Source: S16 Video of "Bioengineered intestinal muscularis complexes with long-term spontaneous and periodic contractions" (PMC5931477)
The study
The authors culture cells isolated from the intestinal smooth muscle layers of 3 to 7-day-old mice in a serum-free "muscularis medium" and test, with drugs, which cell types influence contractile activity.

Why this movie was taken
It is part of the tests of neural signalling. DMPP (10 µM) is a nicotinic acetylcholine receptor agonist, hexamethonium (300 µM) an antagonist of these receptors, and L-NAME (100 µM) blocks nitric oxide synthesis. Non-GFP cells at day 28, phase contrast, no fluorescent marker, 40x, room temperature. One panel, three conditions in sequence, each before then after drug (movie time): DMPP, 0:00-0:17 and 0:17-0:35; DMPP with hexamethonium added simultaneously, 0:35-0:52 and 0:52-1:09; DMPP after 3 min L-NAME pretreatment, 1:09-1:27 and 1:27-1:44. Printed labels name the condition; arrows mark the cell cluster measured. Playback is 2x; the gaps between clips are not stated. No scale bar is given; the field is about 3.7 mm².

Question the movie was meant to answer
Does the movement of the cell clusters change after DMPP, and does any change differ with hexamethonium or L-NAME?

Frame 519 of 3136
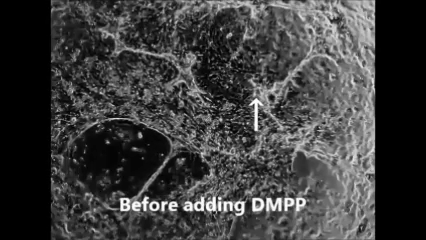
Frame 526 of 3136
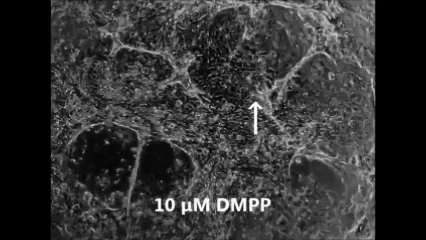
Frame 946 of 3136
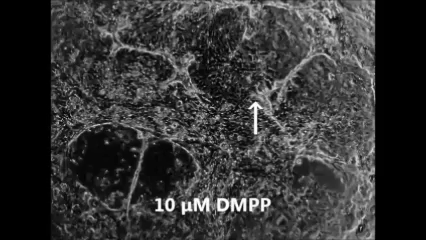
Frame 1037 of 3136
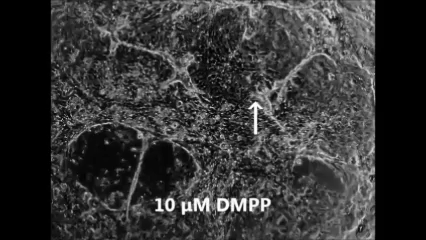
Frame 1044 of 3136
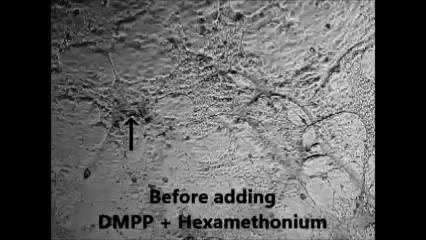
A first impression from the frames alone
One cord escapes the DMPP quiet while the neighbouring sheet stays silent. The cord beat at its own rate before the drug (about 15 per minute against 22 in the sheet). In DMPP it still makes isolated movements, including a local pull and return late in the clip, while the sheet shows no repeated beat. A uniform block of the contractile machinery would not easily spare one small region. Uneven innervation, a pacemaker group with weaker nitric oxide sensitivity, or a region coupled too loosely to be silenced could do it. The first events are about 10 seconds apart against about 4 at baseline, which might mean a still-running pacemaker with dropped beats rather than a slowed one.

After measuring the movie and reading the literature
One muscle cord keeps contracting during DMPP
In the one dish filmed with a nicotinic drug, a single cord of gut muscle cells still contracted four or five times in 34 seconds while the cluster that the authors measured and most of the sheet showed no beats; why that cord differed was not tested.

The causes offered for this observation are untested. There is one DMPP field, no stain, no calcium signal, and no film of the first 0.6 minutes after the drug. What follows separates what is seen from what is guessed.

Seen: before DMPP the left branched cord beat about 15 times a minute and the arrowed cluster about 22. In DMPP the arrowed cluster went from 13 detected beats to none, matching Fig 5B. The cord's node made four clear contractions (11.2, 21.6, 29.2, 32.4 s) and one weak one; its branch point made one, of near-baseline size. Motion of about 4 pixels converged inside the field while the middle and right sheet moved at most 0.3 pixel. Compression steps do not explain this.

Less tidy: the moving patch includes the left sheet and the strand across the gap, and that strand shifted about a pixel roughly two seconds before the first node event. The sheet is quiet of repeated beats, not motionless, and a source elsewhere is not fully excluded.

Whether the cord escaped inhibition or simply kept a sparse rhythm cannot be decided. Intervals of 10.4, 7.6 and 3.2 s suggest return towards the baseline of 3.8 ± 1.1 s, but the opening 11 s of quiet is no longer than the following gap, and a second detector found evenly spaced events. Dropped beats cannot be tested with three intervals.

Two of three other movies also show local survivors: one spot in niflumic acid, contracting about every 10 s rather than 2.3 s though the paper's trace from another cluster is flat, and two small spots in 400 µM tetrodotoxin. None was found in nitroprusside. These drugs act differently, so a cause special to nerve-released nitric oxide is not required, but a shared cause is not shown. Separate rates before the drug do not predict survivors: the nitroprusside field had them and kept none; the niflumic field had one rate and kept one.

My reading is ordinary patchiness of block, with active local contraction (about 60%). Escape of one domain (about 30%) and local insensitivity (about 20%) are possible forms of it or rivals to it.

The paper does not mention the cord and plots only the arrowed cluster. The nearest known result is unequal escape of calcium firing sites in interstitial cells of Cajal from nerve-evoked, nitric-oxide-dependent inhibition. What remains new is one cord in one culture, and a caution that one plotted cluster overstated the completeness of the block in this DMPP field and in the niflumic acid field.

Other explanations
All cause-level rivals are untested and overlap. 1) Escape or recovery of a separately paced domain as nicotinic drive fades: about 30%. For: shortening threshold intervals, two centres starting at different times. Against: a check detector, the SNP and niflumic fields above; the far end of the right cord was also slow (13.8/min) yet not visibly beating, with poor flow there. 2) Lasting local insensitivity to nitric oxide or sparse innervation: about 20%. For: one region; about 10 s between early events. Against: survivors also under niflumic acid and TTX, which do not act by nerve-released nitric oxide; but sparing there may have other causes. 3) Running pacemaker with dropped beats: about 15%. Intervals are 2.7, 2.0 and 0.8 baseline intervals, n = 3, baseline SD 1.1 s: uninformative. 4) Passive pull from outside the plane or field: about 10%. Against: convergence inside the field, quiet edges, two directions. For: the gap strand moved about 2 s before the first node event, so an unseen source elsewhere is not excluded. 5) Uneven drug mixing: about 10%; not measured. 6) Codec or drift artefact: <2%. The remainder is unspecified.

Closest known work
Nearest, opened: PMC5900014. In mouse small intestine, nerve stimulation first stops calcium transients in interstitial cells of Cajal of the deep muscular plexus through nitric oxide; firing sites then escape at different times (0.2-9.9 s) and neighbouring cells are not coordinated. Same: uneven activity among neighbouring units under neurogenic inhibition. Differs: electrical stimulation of seconds, single-cell calcium, intact tissue. Left as new: only that 1 cord in 1 cultured network contracted under DMPP while the plotted cluster did not. PMC6416298 (opened, keyword passages only): nitric oxide suppresses these cells in colon; no regional escape in passages read. PMC7817771 (not opened; abstract opening only): nitric oxide needed for clustered intestinal contractions. PMC5931477: source, opened. Eight searches found no paper on regional escape from DMPP in such cultures.

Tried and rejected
My earlier draft said that the cord was silent and then restarted, and that pre-existing rate domains explain it. Withdrawn as conclusions: the 11.2 s quiet matches the next 10.4 s gap, the second detector shows regular 8-10 s spacing, and rate domains do not go with survivors across movies. Also rejected: residual SNP motion (last-frame fade); periodogram rates in DMPP (too few events); far-right flow in early DMPP frames; 10 µM TTX (field still beating, median 22 to 12/min). The dropped-beat test was uninformative. A check returned no printout; its saved results were reused and completed.

